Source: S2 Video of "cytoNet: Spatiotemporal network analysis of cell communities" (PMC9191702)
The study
The authors present cytoNet, software that turns microscope images of cells into networks (cells are nodes, neighbour relations are edges), and apply it to several cell and tissue types, including human neural progenitor cells in culture.

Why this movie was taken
It belongs to the part on cell-cycle regulation in differentiating progenitors. ReNCell VM human neural progenitors stably carry FUCCI reporters (Cdt1-mCherry, Geminin-Venus) and the nuclear marker H2B-Cerulean. They were plated sparsely on laminin and imaged (20X objective) after growth factors were withdrawn to induce differentiation. Single panel: grey phase contrast frames with a software overlay. Nuclear outlines: magenta, mCherry-positive (G1); green, Venus-positive (S/G2/M); blue, neither reporter (called quiescent by the authors). Yellow lines are proximity edges, joining nuclei whose centres lie closer than a threshold set by nuclear diameter. One frame every 10 min; the clock at top right runs from 0:10 to 57:50 hrs. No scale bar.

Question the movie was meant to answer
In a sparse culture, how do the cell-cycle states of neighbouring cells compare with each other over time?

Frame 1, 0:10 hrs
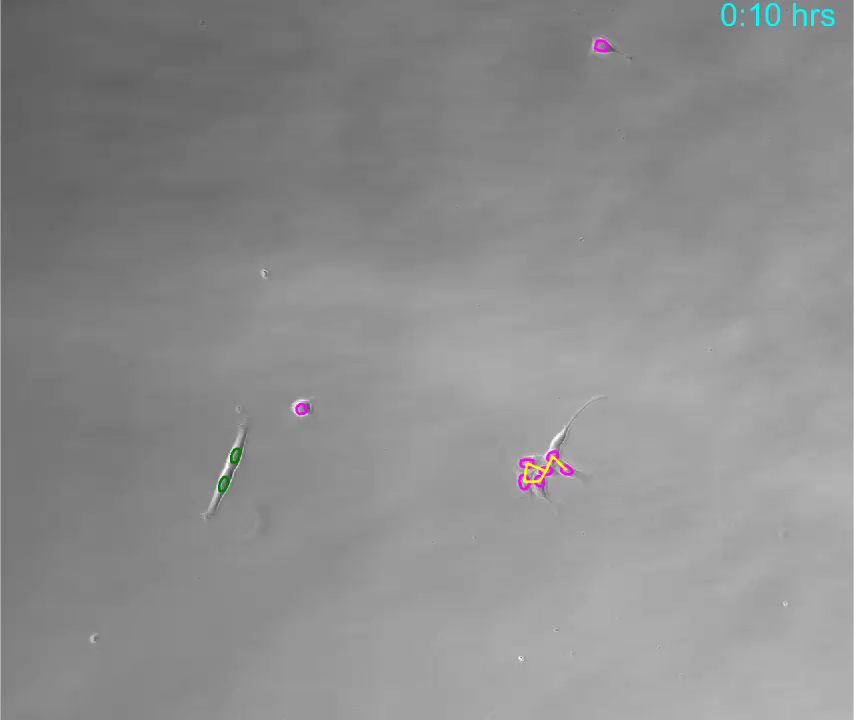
These are human neural progenitors on laminin, which they grip through integrins to spread and migrate. Growth factors normally keep them cycling; withdrawal favours cell-cycle exit and differentiation into neurons and glia, though cells already past the restriction point can usually finish their division, and this line also carries v-myc, which favours cycling (PMC1888696). FUCCI reports this through protein destruction: Cdt1-mCherry accumulates in G1 and is degraded once S phase begins, while Geminin-Venus builds up through S/G2/M until APC/C removes it around mitotic exit. Cells with neither reporter are called quiescent here, but newborn G1 cells can also be dark. The experiment asks whether neighbours share cell-cycle state, through common ancestry, contact signalling such as Notch, or both.

At the start the culture is very sparse and mostly in G1. A tight cluster has about six outlined nuclei, all Cdt1-positive and joined by proximity edges. A seventh, spindle-shaped cell extends a long, thin process; it has no outline, although the raw reporter movie of this field shows it with the brightest Cdt1, so the network already misses a cell. Two isolated cells are also in G1: one is still compact and rounded, the other has a short process. The only Geminin-positive cells are two spindle-shaped cells aligned end to end, probably sisters; they match in phase although their nuclei are too far apart to earn an edge. Neighbours therefore already agree, but one frame cannot separate shared lineage from signalling.

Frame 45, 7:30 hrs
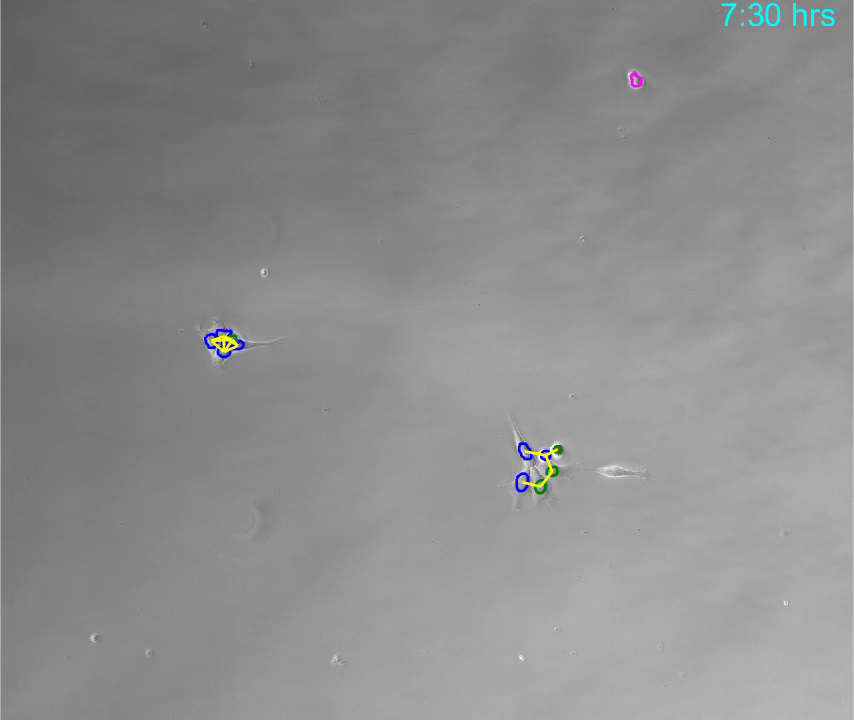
The progenitors keep cycling despite growth factor withdrawal, probably because many had already committed to S phase. In the large cluster, which began wholly Cdt1-positive, a first cell gains Geminin by 2:20 and the rest lose Cdt1 over about five hours; by 7:30 about three of six outlined nuclei carry Geminin, and the raw reporters show fainter Geminin in others. The dark neighbours are therefore mostly in early S rather than quiescent, and S-phase entry here is loosely synchronous.

The Geminin-positive pair briefly separates, then gathers with the nearby G1 cell, which goes dark by 3:00. Both members of the pair lose bright Geminin between 6:20 and 6:40, as the rounded group goes from three outlined nuclei to about five. They have almost certainly divided together, as expected of sisters, with APC/C removing Geminin and leaving dark newborn G1 daughters; the remaining faintly Geminin-positive nucleus is probably the former G1 cell.

The isolated cell collapses into a compact body by 2:20 and stays Cdt1-positive; poor adhesion or declining health fits this as well as lack of contact. The unoutlined spindle cell exchanges Cdt1 for Geminin between about 5:20 and 7:30, in step with the cluster it is leaving, but the network cannot record it.

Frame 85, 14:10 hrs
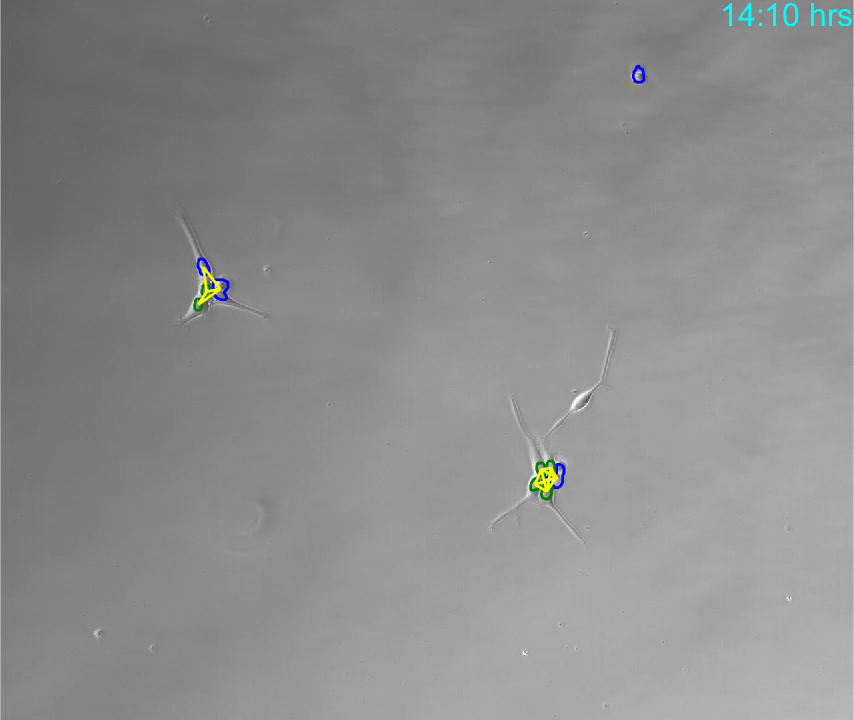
The large cluster is now moving through S/G2 almost as a unit: by 9:40 about four of its five outlined nuclei carry Geminin, and they hold it to 14:10. This supports reading most of its dark cells at 7:30 as early S. Their somas pack together, probably through cadherins, while lengthening processes explore the laminin.

In the other cluster one faintly Geminin-positive nucleus loses its signal by about 10:00, and Geminin then returns in about two nuclei from 12:00. The presumed daughters thus re-enter S phase about five and a half hours after birth. Their Cdt1 signal never rises above background in the raw reporters during that G1, while the same reporter is plain in the large cluster at the start. Weak Cdt1-mCherry in this lineage is the likeliest reason, so "quiescent" mislabels these cells. Overlapping nuclei leave lineage uncertain, and neighbours now differ in phase.

The isolated cell's Cdt1 fades to background by about 10:00 with no Geminin to follow, and it stays compact; declining health fits better than S-phase entry.

The unoutlined cell stays Geminin-positive as it alternately rounds and respreads without dividing, then reaches back toward the large cluster: a possible contact between cells in matching phase that the network omits.

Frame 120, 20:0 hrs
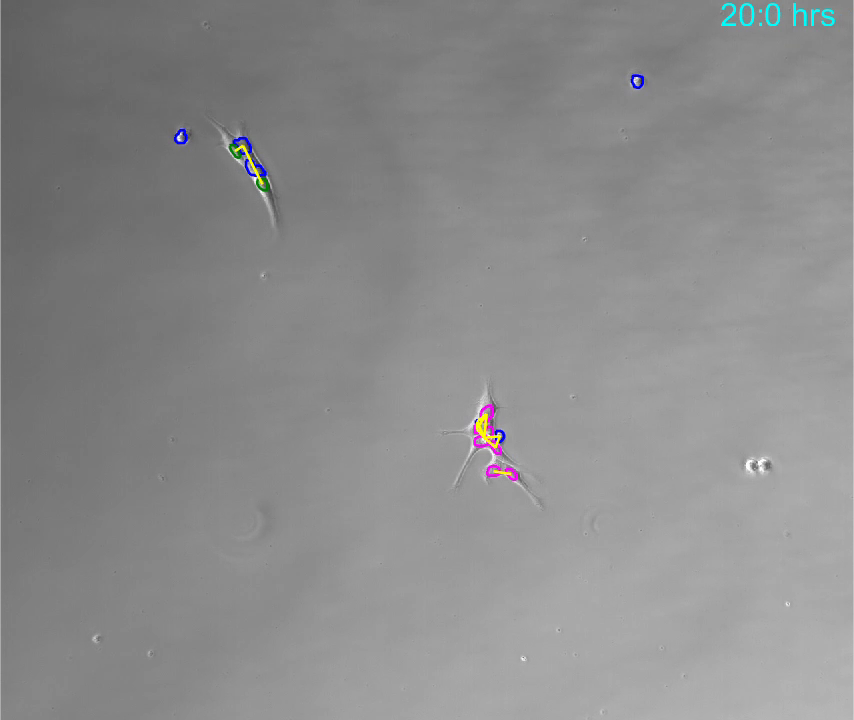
The large cluster passes through mitosis and enters G1, but its cells go one at a time. Geminin-positive nuclei fall from four at 14:20 to three by 14:40, two by 16:00, one by 17:00 and none by 17:40, so relatives in contact leave mitosis over about three hours. Cdt1 first emerges from about 16:00, within about two hours of the first Geminin loss, and by 20:00 most of about eight outlined nuclei are Cdt1-positive, up from five. APC/C removes Geminin at mitotic exit and ends the ligase activity that kept the Cdt1 reporter low; for the original FUCCI fragment that ligase is SCF-Skp2 (PMC10958192). Sister pairs now help make neighbours match, so agreement need not mean signalling.

The other cluster carries Geminin in up to four nuclei while migrating, falling to two by 19:20, and sheds a small, compact, dark body by 18:00 that never respreads, possibly a dying cell.

The unoutlined cell touches the large cluster, leaves, and rounds for good from 19:30. It becomes two round bodies at 20:00, in the same frame that its Geminin collapses: a division the network misses, and one that shows how abruptly Geminin goes at mitotic exit. The isolated cell stays compact without Geminin, making slow S-phase entry unlikely.

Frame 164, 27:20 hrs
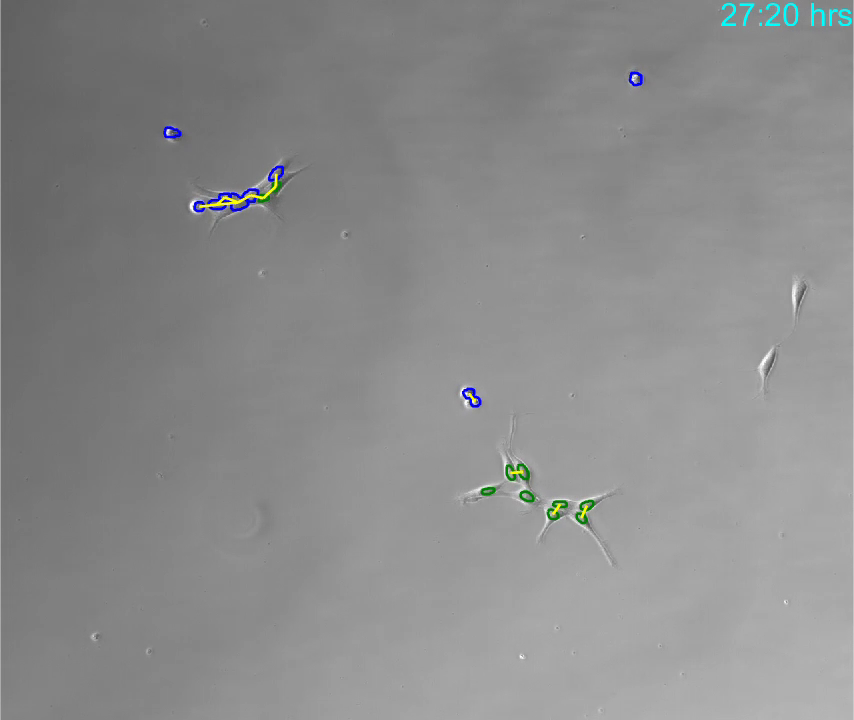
The large cluster enters another S phase, so commitment before growth factor withdrawal no longer explains its cycling. Daughters born between about 14:30 and 17:40 begin to gain Geminin from 21:40, and all eight outlined nuclei carry it by 27:20. Inherited mitogen signals such as cyclin D, local growth factors, or the v-myc carried by this line (PMC1888696) could have taken them through G1. The cells match although spreading has left only three edges among them, so the distance threshold underestimates relatedness or contact.

Beside them, two compact bodies, dark for both reporters, appear by 23:40 and never respread; they look like the remains of dying cells rather than newborn daughters.

The other cluster's last two Geminin-positive nuclei lose it two hours apart, by 21:20 and 23:50, while outlined nuclei rise from four to about six, which fits divisions. Cdt1 stays at background even in the raw reporters, and faint Geminin is back by about 26:00. This lineage therefore passes through G1 without visible Cdt1-mCherry, so dark need not mean quiescent.

The unoutlined pair respreads end to end by 21:10, confirming division. In the raw reporters both daughters gain Cdt1 by about 22:30 and Geminin by 26:10, so these sisters stay in step through a six-hour G1 that the network never sees. The isolated cell is unchanged.

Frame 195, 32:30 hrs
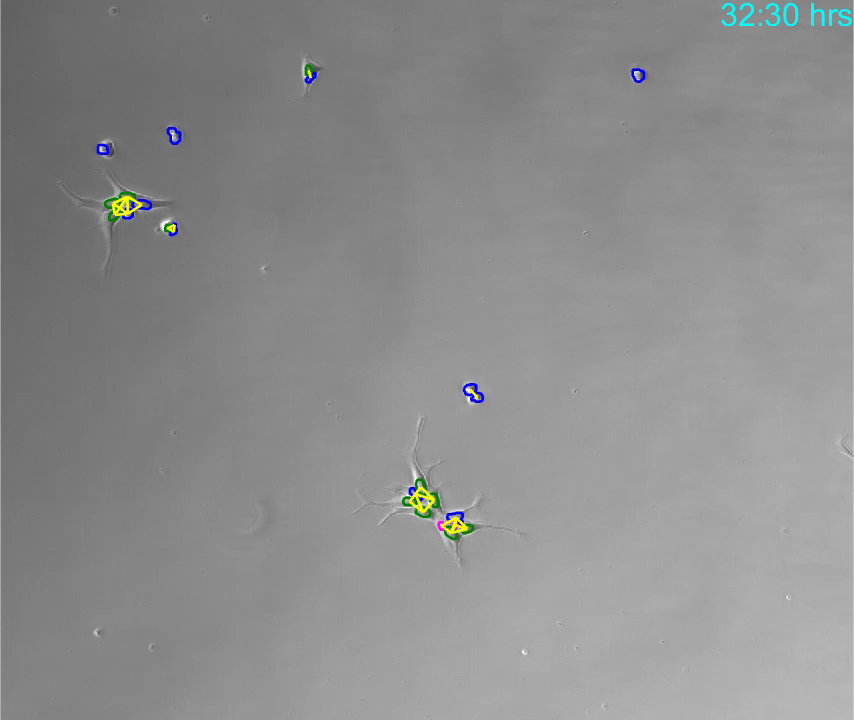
The two clusters have fallen out of phase: the large one is reaching mitotic exit while the other is in S phase. The large cluster's cells keep Geminin while migrating as a chain, probably through cadherin contacts, then pack together by 30:50. Dark nuclei and one Cdt1-positive nucleus by 32:30 suggest APC/C has begun removing Geminin in the first daughters. Cdt1 last emerged near 16:20, so this cycle took roughly 15 hours, with no sign of slowing.

In the other cluster, Geminin spreads from one outlined nucleus to about four by 29:50 and to most by 32:30; raw signal had been rising faintly since about 26:00. Geminin last began to rise here near 12:00, so this cluster also cycles in about 14 hours, yet it never shows Cdt1, strengthening the case for a weak reporter over quiescence. Two more compact bodies appear beside it at 31:20 and 31:50, probably shed or dying cells.

A round Geminin-positive cell appears away from both clusters by 30:40, probably settling from the medium, and respreads; its double outline at 32:30 encloses a single nucleus and is not a division. The unoutlined pair, both Geminin-positive in the raw reporters, migrates out of view, leaving only a process at the edge.

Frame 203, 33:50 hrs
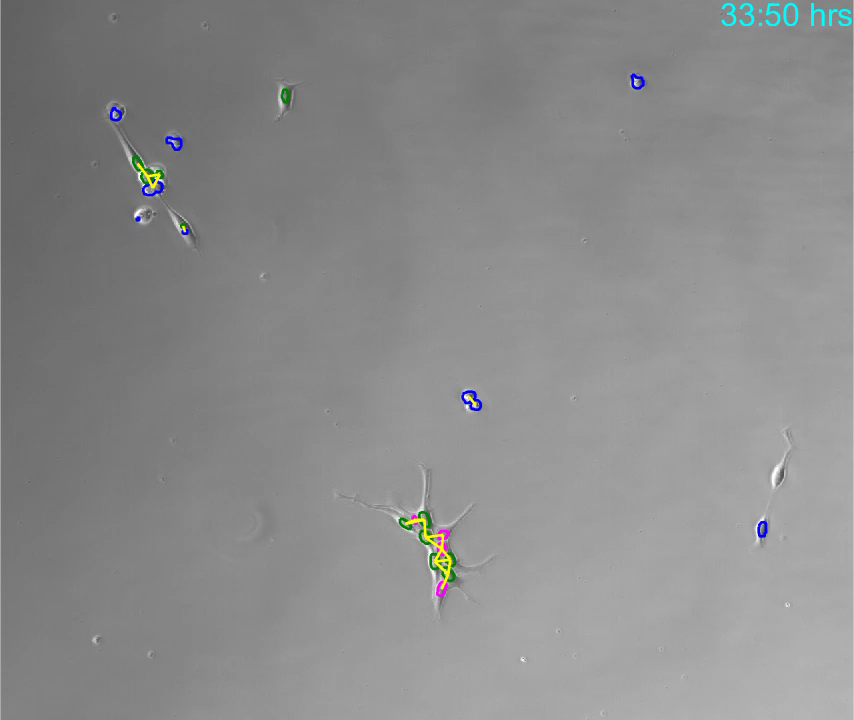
The large cluster is leaving mitosis one cell at a time, so touching neighbours now differ in phase. Its two subgroups draw into one chain, and Cdt1-positive nuclei rise from one to about three while roughly six keep Geminin. Relatives sharing contacts have thus drifted apart by at least 80 minutes, probably through small differences in cycle length.

The other cluster stays largely Geminin-positive but remodels quickly: its cells withdraw side processes, stretch along one axis, and by 33:40 one spindle-shaped cell pulls away. Motility evidently continues through S/G2. A compact body sticks to this cluster, emerges on its far side, and is granular and unspread by 33:50, probably dying.

The solitary Geminin-positive cell elongates around its single nucleus.

Unoutlined, Geminin-positive cells re-enter at the edge, probably the pair that left. One of them is tied by a thin process to a different cell that does have an outline. That outlined nucleus flickers between Cdt1-positive and dark, suggesting Cdt1 near the detection threshold rather than true switching into quiescence. Linked cells here are thus in different phases, with only one of them in the network.

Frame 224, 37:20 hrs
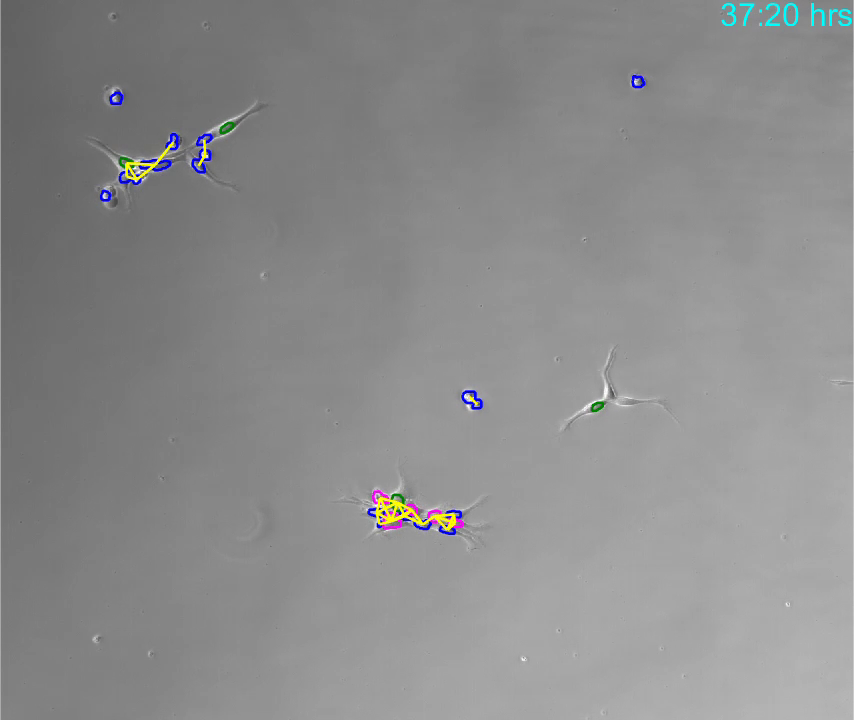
The large cluster has almost finished leaving mitosis and has drawn into a compact group. Bright Geminin falls from about six nuclei to one, while about five carry Cdt1 and four are dark, probably newborn G1 cells that have not yet accumulated it. Exit has now taken nearly five hours and one cell is still in S/G2/M, so synchrony among these relatives is decaying.

The other cluster balls up at 34:30 and loses almost all Geminin by 34:40, in the raw reporters as well as the outlines, then respreads with radiating processes and more outlined nuclei. Near-simultaneous mitotic exit fits: its cells had carried Geminin, at first faintly, for about eight hours. One nucleus is Geminin-positive again by 36:10. The solitary Geminin-positive cell probably migrates in and touches this cluster by 36:50, making a likely unrelated neighbour. An edge also ties in a compact, probably dying body.

Beside the large cluster, the unoutlined Geminin-positive cell pulls up against its outlined partner, rounds at 35:50 and becomes two bodies at 36:10 as its Geminin breaks up and fades; both daughters respread by 36:50. If it is one of the sisters born at 20:00, its cycle took 16 hours. The outlined partner carries its own Geminin from about 36:30, so its earlier darkness was late G1 or early S, not quiescence.

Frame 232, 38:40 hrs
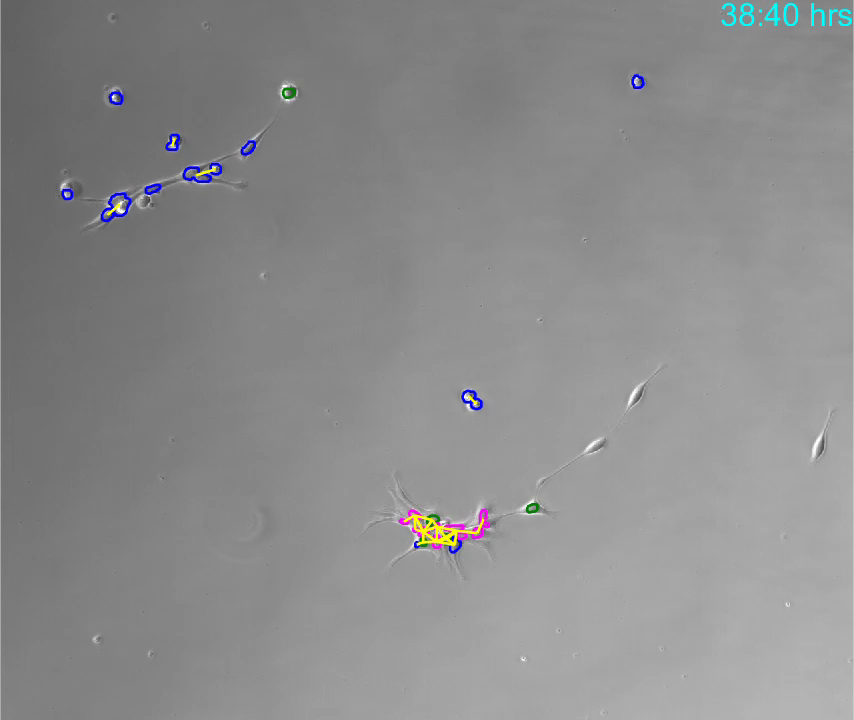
Touching neighbours now often differ in phase, because migration is mixing cells of different histories. From 37:50 the outlined Geminin-positive cell and the two unoutlined daughters born beside it at 36:10 draw apart, joined by thin processes. The Geminin-positive cell leads, and from 38:10 it appears linked by a process to the large cluster, most of whose outlined nuclei are now in G1. It earns no edge, so the network misses this mixed-phase contact. Another unoutlined cell enters nearby; such cells probably have too little H2B-Cerulean to be detected.

The other cluster stretches into a chain that is almost entirely dark, having lost its own Geminin-positive nucleus by about 38:00; the raw signal goes too, so a late mitotic exit is more likely than hidden nuclei. At its tip, the probable newcomer moves away, then rounds between 38:30 and 38:40 while keeping Geminin. After nearly eight Geminin-positive hours this could be mitotic entry, but recoil from losing adhesion would look the same.

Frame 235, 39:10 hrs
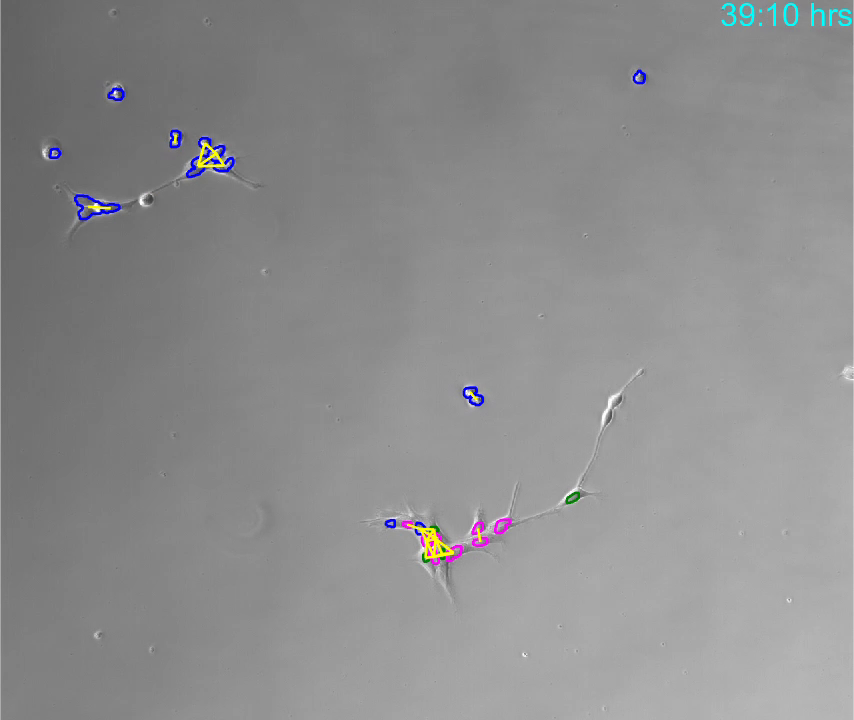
The probable newcomer is pulled back into the smaller cluster. By 38:50 the round, Geminin-positive cell and the dark cell tethering it have sprung several nuclear lengths toward the chain, faster than these cells usually crawl, so actomyosin tension in the process probably did the work once the cell's grip on laminin weakened. It stays round and Geminin-positive to 39:00, but no outline there carries Geminin at 39:10. Such abrupt loss fits APC/C activation at anaphase, and mitotic rounding could itself have weakened adhesion, so recoil and mitosis need not be alternatives. Crowded nuclei hide any daughters, so division is unproven.

That pull also helps split the chain into two dark groups joined by a thin strand carrying a compact, probably dying body.

The large cluster unpacks into a chain, still mostly Cdt1-positive with a few Geminin-positive cells. The Geminin-positive leader backs away yet keeps its process contact, while the two unoutlined spindle cells close up end to end.

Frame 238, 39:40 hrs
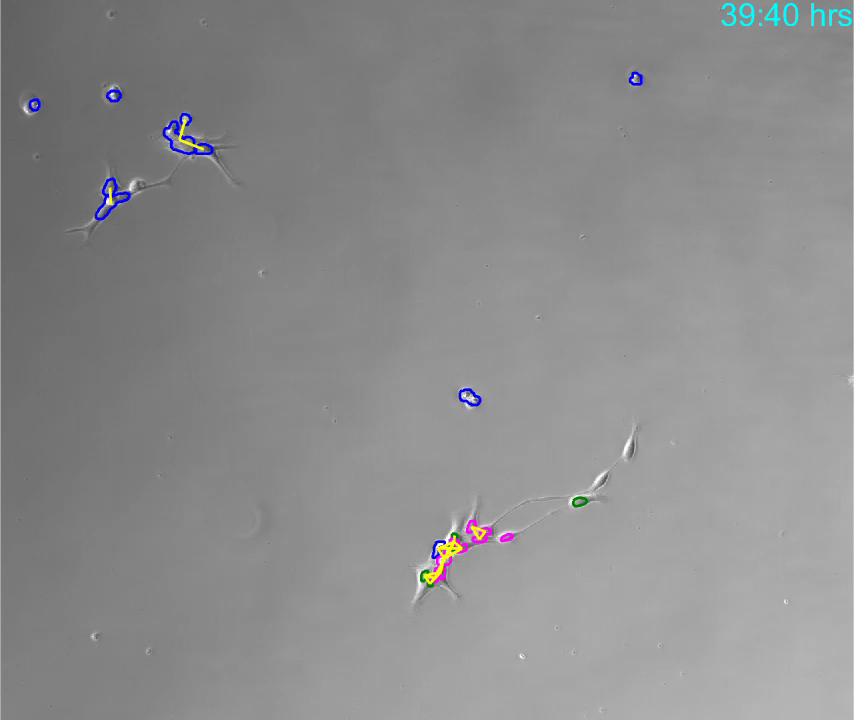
The progenitors are reconnecting through processes faster than their cell-cycle states change. One unoutlined spindle cell rounds at 39:20 and respreads by 39:30 with no added cell, so this looks like loss of grip rather than mitosis. In the raw reporters both spindle daughters now carry Cdt1, about three hours after birth, so these sisters enter G1 together. The pair then slides down to the Geminin-positive leader, probably pulled by actomyosin in the retracting process.

A Cdt1-positive cell moves out of the large cluster along the process linking it to the leader. A second process beside it swings around and extends, and by 39:40 a continuous strand reaches the leader and its spindle neighbour. These G1 and S/G2/M cells now share two likely contacts but no edge. The cluster itself withdraws its side arm and elongates along another axis, still mostly in G1.

The smaller cluster's two groups stay dark, joined by a thin strand. A Geminin outline returns there for a single frame at 39:30 without the bright signal the newcomer had carried until 39:00, so it looks like threshold flicker and leaves mitotic exit at 39:10 as the best reading.

